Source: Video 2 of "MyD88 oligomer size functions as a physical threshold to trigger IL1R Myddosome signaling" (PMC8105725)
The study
The authors put live mouse EL4 lymphoma T cells on glass-supported lipid bilayers carrying IL1β, and film the cell surface touching the bilayer by TIRF microscopy to study how the adaptor MyD88 and its partner kinases behave during IL1 receptor signaling.

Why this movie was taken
It illustrates automated tracking and measurement of MyD88 spots (puncta). MyD88 is tagged with GFP at its own gene. Panel A: GFP image (greyscale). B: same image with tracks, red/pink if a punctum's maximum intensity is <4.5× one GFP, blue if ≥4.5×. The plots update as the movie runs. C: maximum intensities (dark blue) against 1 GFP (green) and an estimated 6 GFPs (lighter blue); shading marks ≥4.5×. D: percentage in each intensity class. E: lifetimes by class, log counts. F: percentage ≥4.5× among puncta lasting <50 s or ≥50 s. G: intensity change against lifetime, with a fitted line. The caption letters these panels A–F. One image per second; printed clock 0–532 s; axes in µm.

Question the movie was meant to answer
How do the brightness and lifetime of MyD88 puncta vary, and are the two related?

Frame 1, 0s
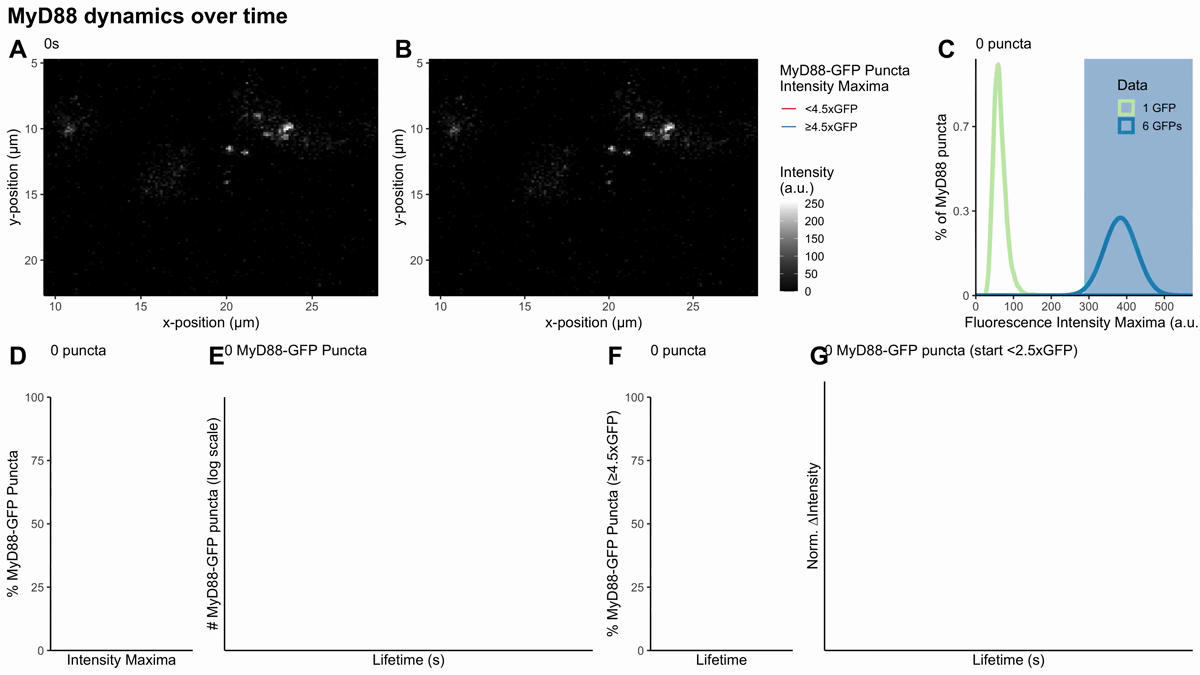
These EL4 T cells are reading IL1β presented on a fluid bilayer, which stands in for a ligand-bearing surface. In the established pathway, IL1β brings IL1R1 and its co-receptor IL1RAP together, and their paired cytoplasmic TIR domains recruit MyD88 from the cytosol. MyD88 molecules then stack through their death domains and provide a platform for IRAK4 and IRAK1/2, forming the Myddosome that drives NF-κB signaling. The assembled complex holds about six to eight MyD88 (PMC5120336), close to the six-GFP reference used here. Small MyD88 assemblies may fall apart, whereas those that reach Myddosome size may be stabilized; comparing maximum intensity with lifetime tests this. Because GFP is on the endogenous gene, MyD88 should be near its natural level.

At 0 s, at least three cells appear to be touching the bilayer, seen as hazy patches of dim MyD88-GFP near the membrane. Two are mostly diffuse, perhaps because they landed recently or have engaged little receptor: a middle cell, and one farther out that I will call the third cell. In and beside the remaining one, the clustered cell, MyD88 is already concentrated into several discrete puncta, including a bright cluster that could be one large assembly or several unresolved ones. Signaling assembly has therefore probably begun before the clock starts; the zero counts mean only that no puncta have been scored yet.

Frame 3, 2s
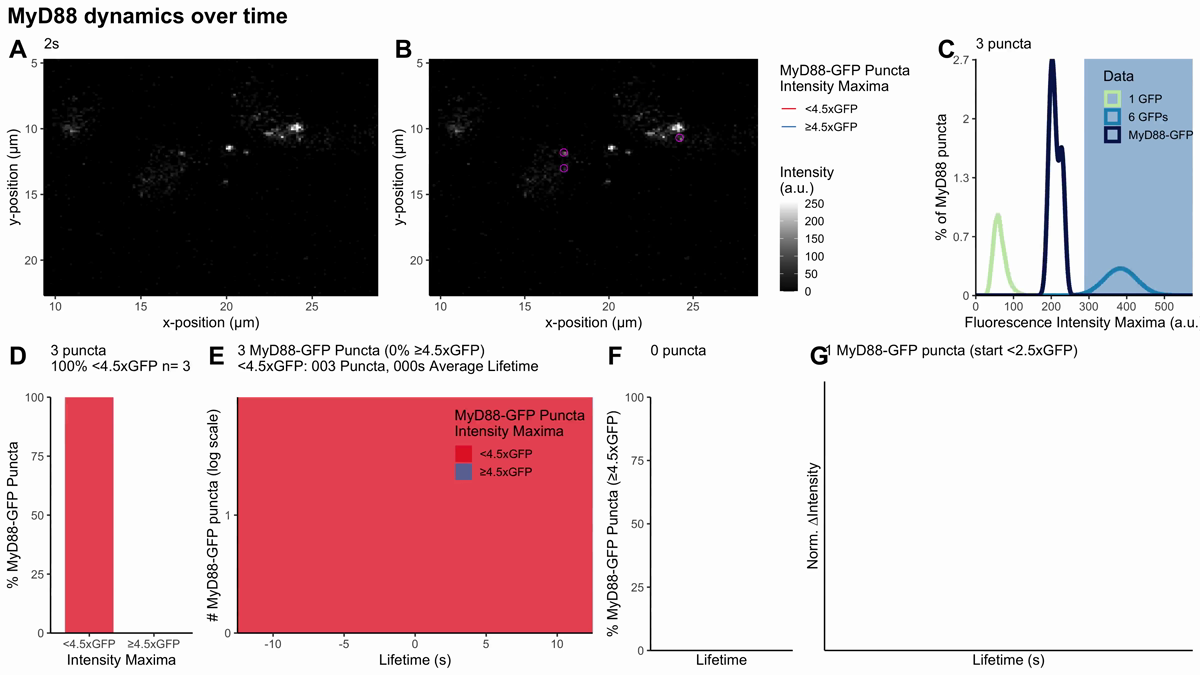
MyD88 is starting to concentrate at new sites in the contact zone, including in the middle cell, where it had looked mostly diffuse. One punctum appears at that cell's edge at 1 s; by 2 s a second is tracked nearby, and a third beside the bright cluster in the neighbouring cell. The maxima plotted for them, about 200–230 units, correspond to roughly three to four GFPs, so all fall below the 4.5× threshold. Panel G counts one punctum as starting below 2.5× GFP, but tracks this short cannot show whether it has gained MyD88.

IL1β-bound receptors may be collecting several MyD88 molecules here, by stepwise addition or arrival of small preformed oligomers. The older bright puncta are not circled, probably because their births were not recorded. An average lifetime of 0 s means only that these tracks are new, so stability cannot yet be judged.

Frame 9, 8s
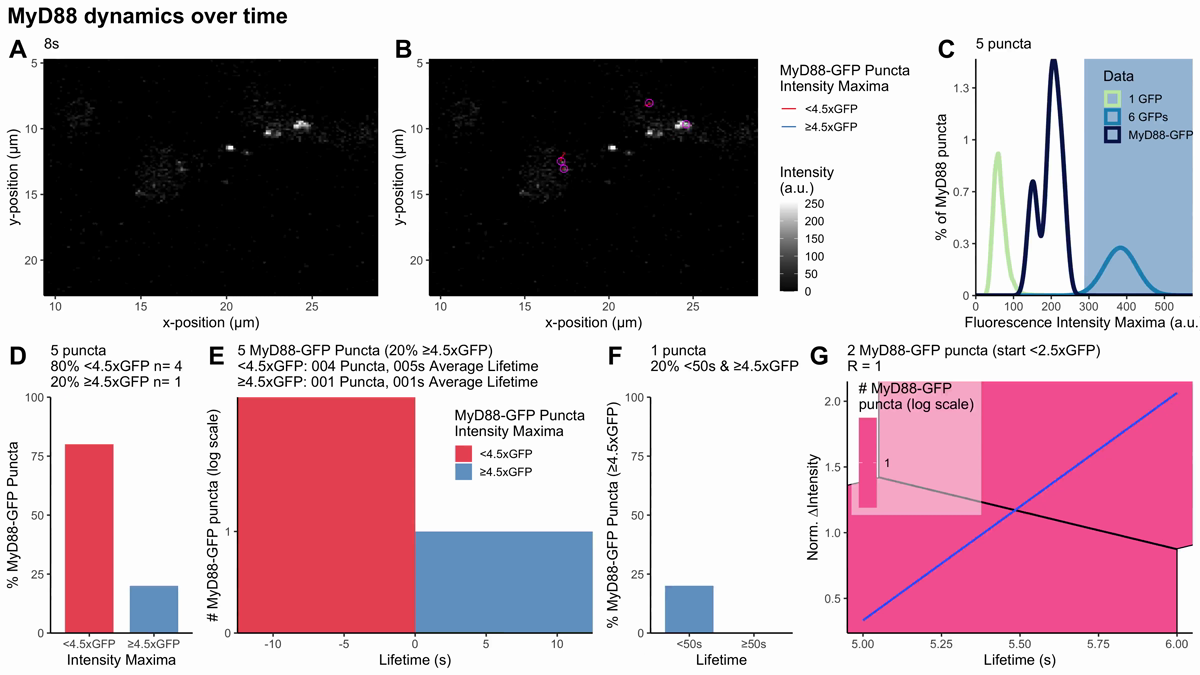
MyD88 appears to be accumulating gradually at one young site and coming apart or leaving at another. In the middle cell, a punctum born at 2 s brightens over about six seconds by roughly two normalised units (probably GFP equivalents), consistent with a few MyD88 molecules joining a small oligomer. Panel C's distribution stays fixed from 3 s despite this growth, so its maxima are probably whole-track values rather than what each punctum has reached so far.

A dimmer punctum born at 3 s beside the clustered cell drops out around 5–6 s and returns, probably near the detection limit. The small punctum beside the bright cluster is no longer tracked.

The first ≥4.5× punctum appears at 7 s inside that cluster. It may be a preexisting assembly that has just become separable, rather than a new Myddosome. R = 1 comes from only two puncta, so brightness and lifetime cannot yet be linked.

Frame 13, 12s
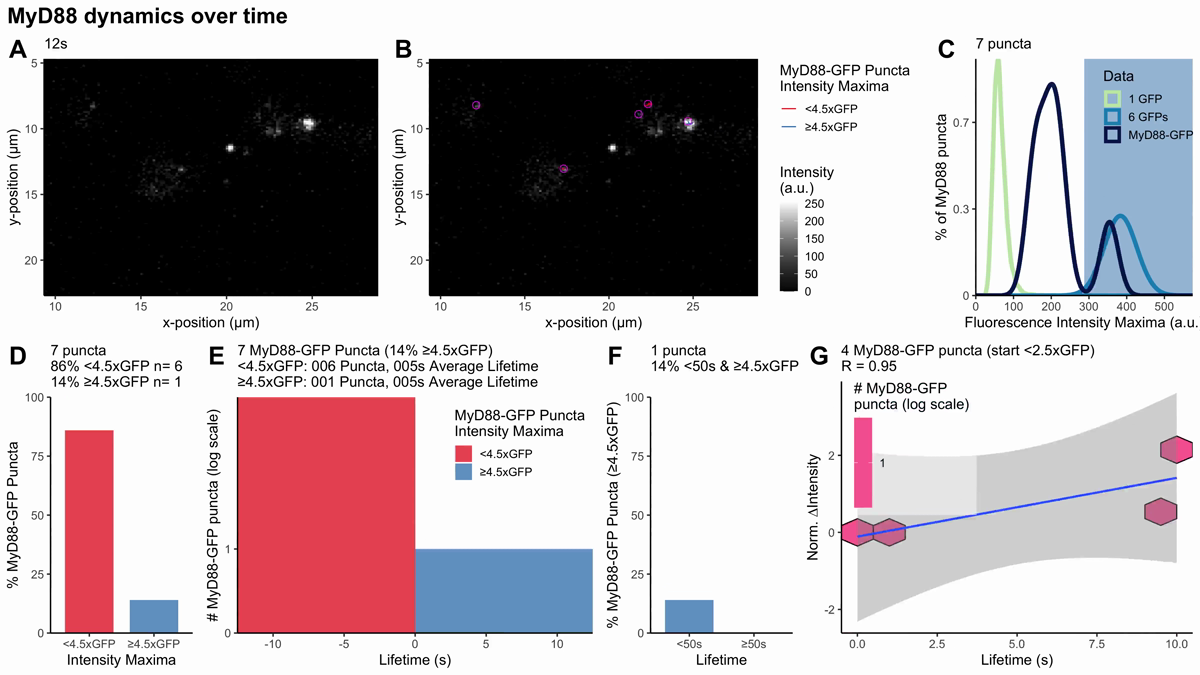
MyD88 is now concentrating in the third cell, which had been only diffuse, and at another site beside the clustered cell. These new puncta appear at 12 s and 11 s, so all three contacts have now produced tracked assemblies, probably because IL1β-bound receptors are nucleating oligomers in each. Both start dim and are too young to show net growth.

The growing oligomer in the middle cell has nearly levelled off, about two units above its start, while the dim 3 s punctum has gained only slightly and remains small. One of the middle cell's paired puncta stops being tracked separately, through dissociation or convergence with its neighbour. A bright, untracked punctum in the clustered cell also fades, by losing MyD88 or leaving the TIRF zone.

A maximum near 355 units, roughly Myddosome-sized, joins panel C although the ≥4.5× count stays at one; if maxima cover whole tracks, the 11 s punctum may grow later. R = 0.95 mainly contrasts newborn with older tracks, so it does not yet show that growth stabilizes assemblies.

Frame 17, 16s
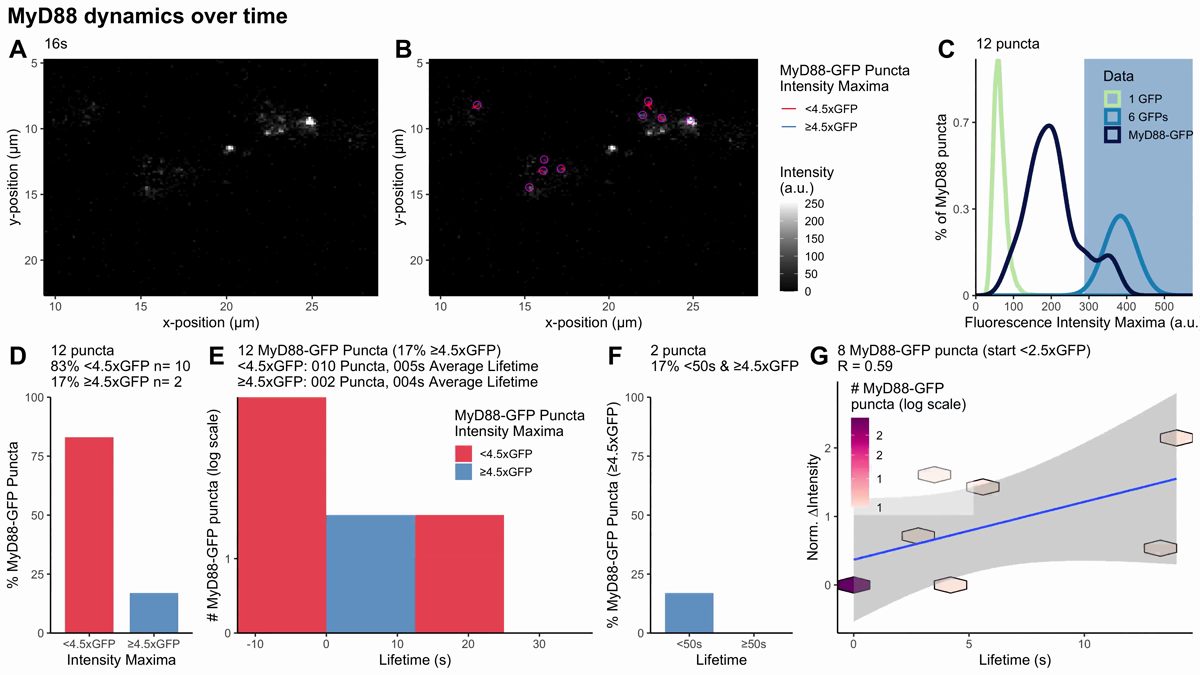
The cells keep nucleating small MyD88 oligomers, fastest now in the middle cell, where tracked sites rise from one to four as IL1β-bound receptors probably recruit MyD88 at separate points. Five new tracks make twelve: one each in the middle and clustered cells at 13 s, one bright one at 15 s, and two in the middle cell at 16 s.

Young assemblies grow unevenly. The 11 s punctum gains about 1.4 units, mostly within one second, and one 13 s punctum gains about 1.6; the other gains about 0.7, and the 12 s punctum shows no net gain. Stepwise MyD88 addition or arrival of small oligomers could explain this, though intensity noise may contribute.

The second ≥4.5× punctum does not add to the dim-start group, so it was probably already bright when detected, perhaps resolved from the cluster. R falls to 0.41, then reaches 0.59 as newborns enter: early gains do not yet predict survival.

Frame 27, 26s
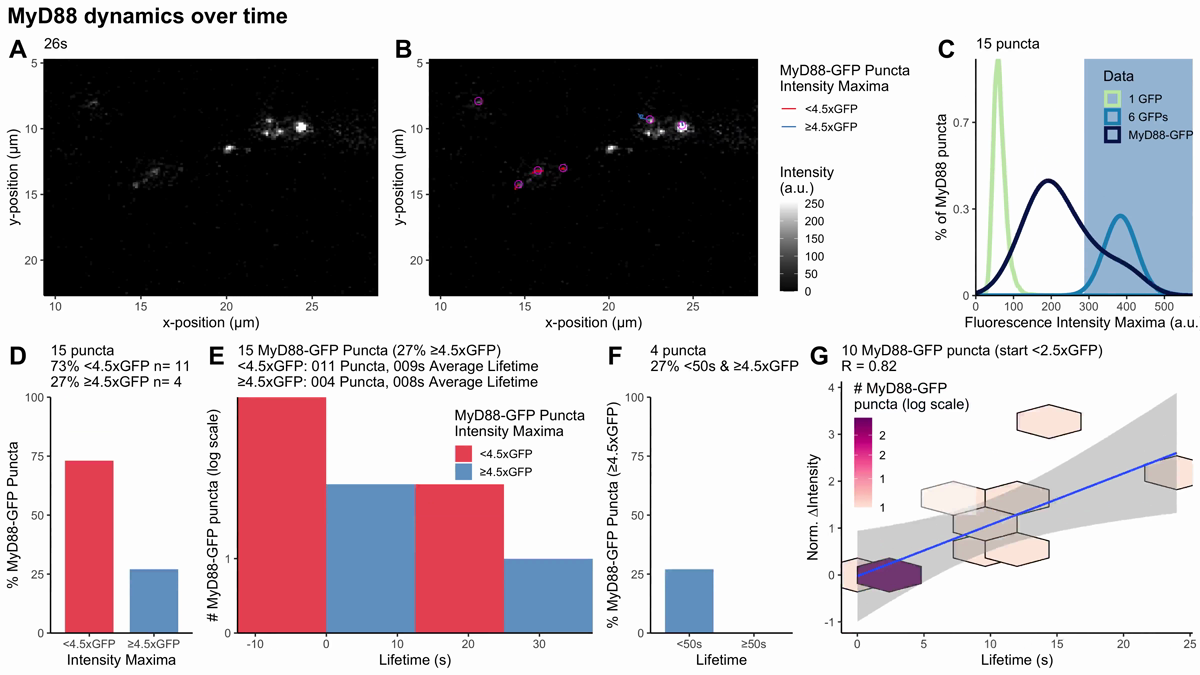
A small MyD88 oligomer appears to have grown into the Myddosome size range while being watched. A dim-start punctum about 14 s old reaches a gain of about 3.3 units, from no more than about 1.6 two seconds earlier, and its GFP signal at the membrane roughly doubles over the same seconds. The ≥4.5× class gains its first member older than about 12 s at 25 s, when no new track is added. It is probably the 11 s punctum beside the clustered cell, which has moved about 0.7 µm toward the cluster. Rapid MyD88 recruitment or fusion with a neighbouring assembly could explain the jump.

The third ≥4.5× punctum, at 21 s, was probably bright when first tracked. The third cell loses its tracked site by 23 s and has one again at 26 s, through new nucleation or re-detection; the middle cell goes from four sites to three.

The class counts follow running maxima, since they change when this assembly grows. Its track was already drawn as large at 13–14 s, so track marking, like panel C, uses whole-track maxima and cannot date a crossing. R reaches 0.82, but older puncta have had longer to grow, and average lifetimes (8 s for bright, 9 s for dim) show no survival advantage yet.

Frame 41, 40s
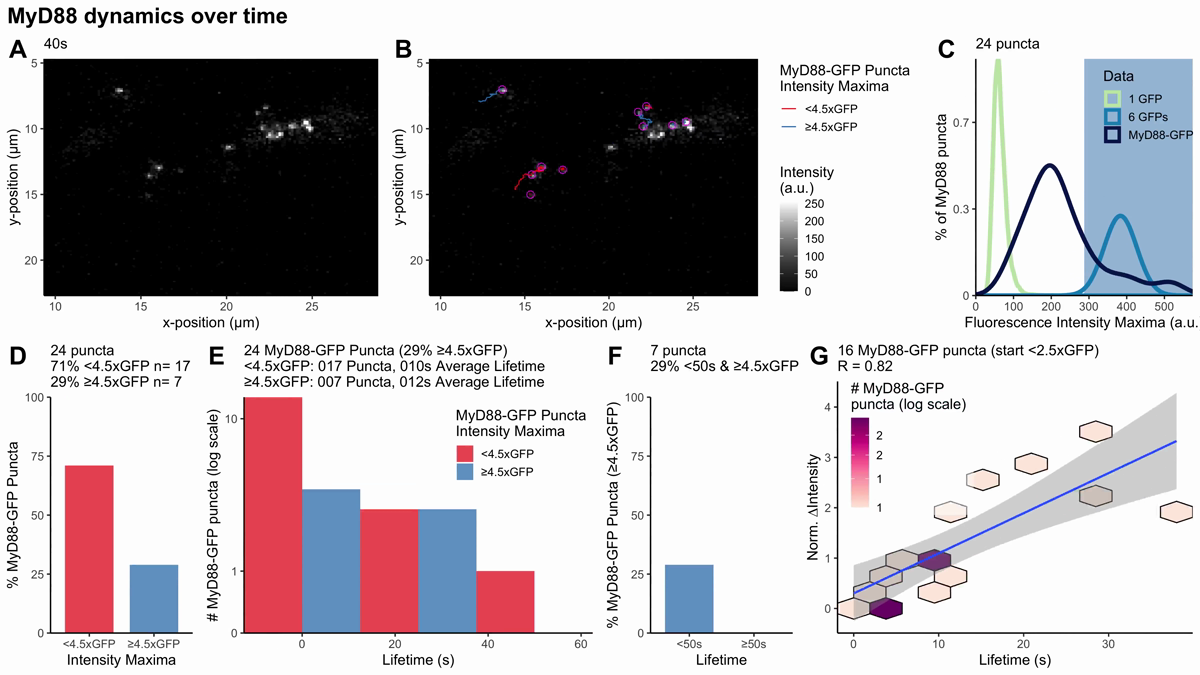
One MyD88 oligomer in the third cell has probably grown to Myddosome size while being watched. Tracked since about 26 s, it travels roughly 2 µm and crosses 4.5× at 36–38 s; it is probably the dim-start punctum about 15 s old with a gain near 2.5. A middle-cell punctum travels a similar distance but stays below threshold, so movement alone does not mark maturation. Receptor diffusion, actin-driven transport or shifting of the cells could carry both.

Growth seems to saturate: the punctum that jumped to 3.3 sits near 3.5 at about 28 s old. The oldest small oligomer survives 38 s yet remains below threshold with a gain near 2, so small assemblies need not dissolve quickly.

The ≥4.5× count rises from four to seven, with one maximum near 510 units, perhaps eight MyD88 or unresolved neighbours. R dips to 0.66 and returns to 0.82, but average lifetimes (12 s versus 10 s) still include ongoing tracks and show little survival difference.

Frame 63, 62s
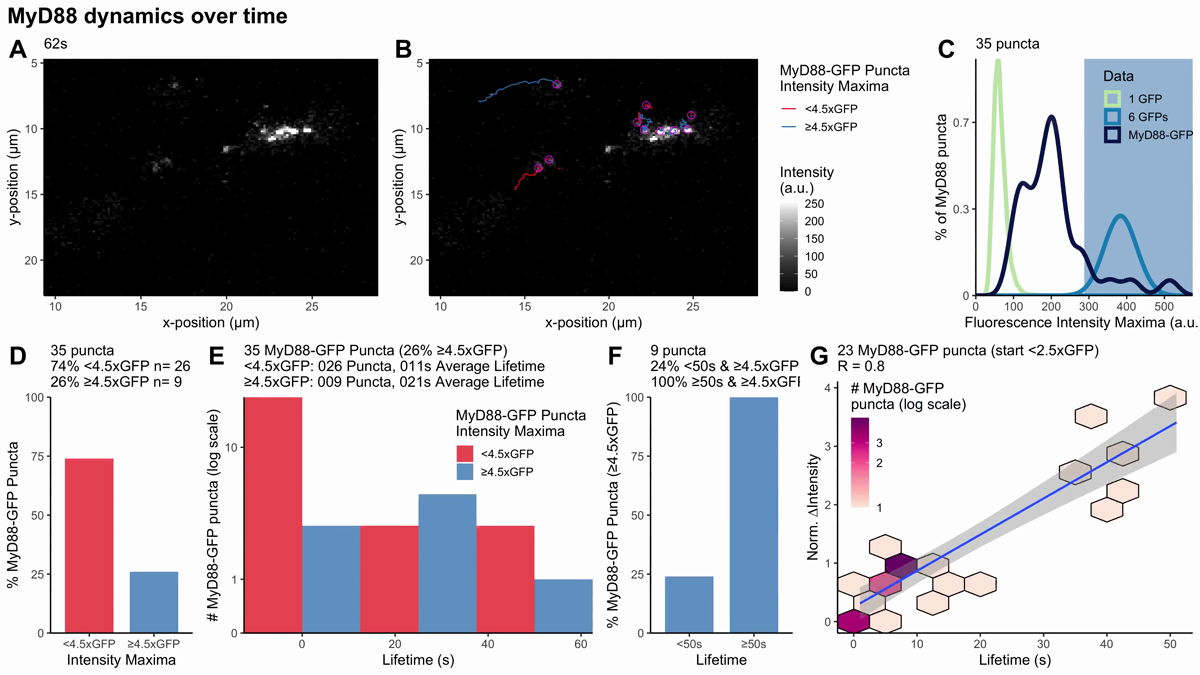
Larger MyD88 assemblies are beginning to outlast small ones, consistent with stabilization at Myddosome size. The ≥4.5× class's average lifetime rises from 12 to 21 s, while the small class stays near 10–11 s as it grows from 17 to 26 puncta. A shoulder near two GFPs suggests many newcomers are dimer-like seeds, most still younger than about 12 s.

The oligomer that jumped at 26 s reaches 50 s with a gain near 3.8, little above its earlier plateau. It is the only punctum in the ≥50 s class, so 100% means one of one. Three subthreshold puncta reached about 40 s, but the oldest has since been lost.

The third cell's mature punctum travels another 3 µm alongside its diffuse MyD88, favouring whole-cell movement. It now looks dim, through MyD88 loss or departure from the TIRF zone; its class retains its past maximum. The middle cell drops from four sites to two and has lost most of its diffuse MyD88, so its membrane is probably lifting away around the puncta that remain. Beyond it, a separate faint diffuse patch has spread since about 45–50 s without tracked puncta, probably a new contact that has not yet nucleated oligomers. The cluster brightens. R dips to 0.66, then recovers to 0.8, with unfinished lifetimes still included.

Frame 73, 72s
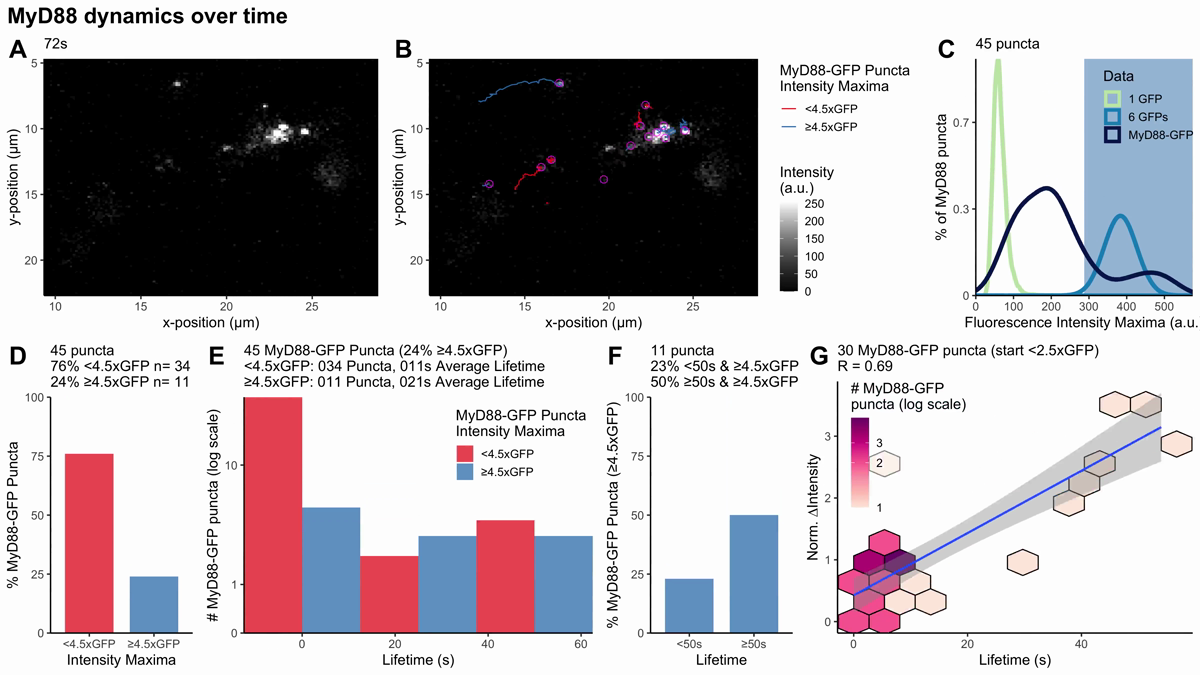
Reaching Myddosome size now looks neither necessary nor sufficient for persistence. At 69 s a subthreshold assembly joins the ≥50 s class, making it one of two. It is probably the middle cell's travelling punctum, now about 54 s old, with a gain near 2.9. The oligomer that jumped at 26 s stays at about 50 s of lifetime, so its track has probably ended through disassembly, fusion or internalization. Average lifetimes still favour large assemblies (21 versus 11 s).

Assembly can also be fast: at 69 s a punctum only about 5 s old shows a gain near 2.5 as the ≥4.5× count rises to ten. Rapid recruitment or merging could explain this. With eight more small puncta, mostly young, R falls to 0.69.

The new diffuse contact beyond the middle cell nucleates its first tracked MyD88 punctum at 69 s, about 20 s after the patch appeared and at its near edge. The third cell's mature punctum is bright again in nearly the same place, so its dimming was reversible, favouring membrane lifting out of the TIRF zone over lasting MyD88 loss. From about 66 s the clustered cell's diffuse margin extends about 4 µm into a lobe, brightest at its tip by 72 s, so the cell is probably spreading there.

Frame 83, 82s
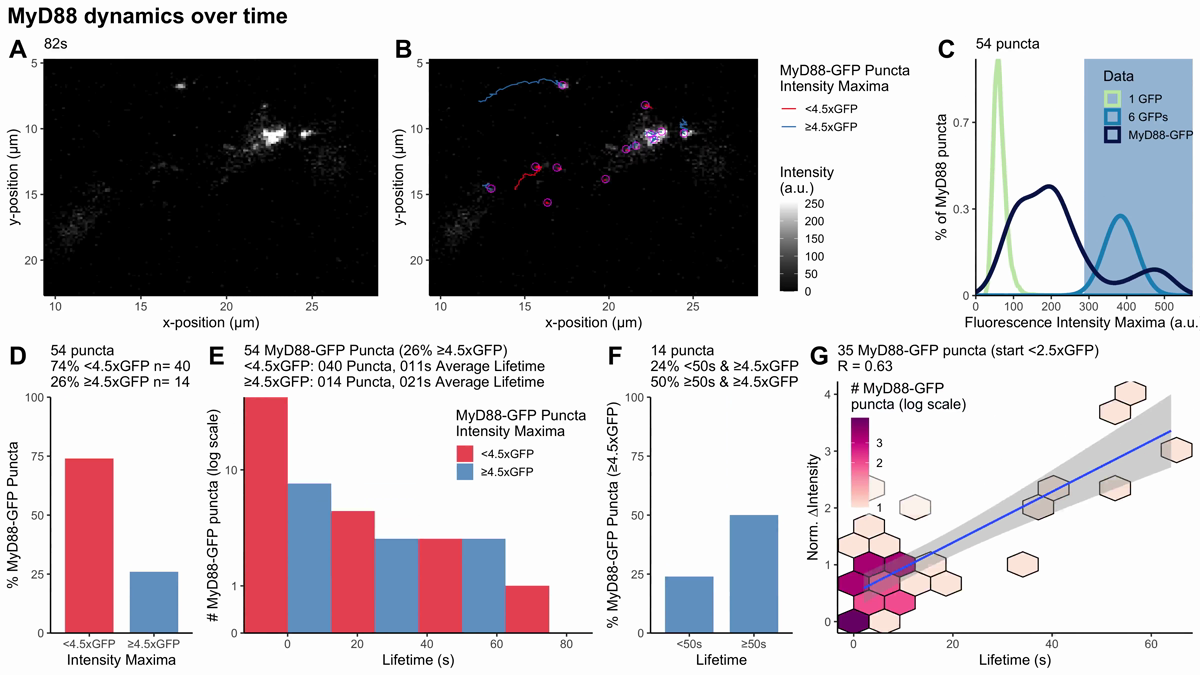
The third cell's travelling assembly now supports the link between growth and persistence: it is probably the punctum that reaches about 56 s with a gain near 4, and it remains bright at the membrane. With it, two of the four puncta lasting ≥50 s are large. The other two stayed below threshold. One, probably the middle cell's travelling assembly, reaches about 65 s with a gain near 3, so it may hold almost enough MyD88 to count as large. A near-complete oligomer may therefore persist too.

The cells keep seeding: nine new tracks appear, five between 77 and 79 s, and the two-GFP shoulder sharpens. At 80 s one small punctum crosses 4.5× with no new track added, by recruitment or fusion. These newcomers pull R to 0.63, while average lifetimes hold at 21 versus 11 s.

The cluster brightens into a less resolved mass, through convergence or MyD88 gain. The lobe beside it dims, so that membrane is probably loosening or being drawn back. The new contact beyond the middle cell brightens and lengthens, and its first punctum, now about 13 s old, slowly gains MyD88 at the edge of the diffuse patch.

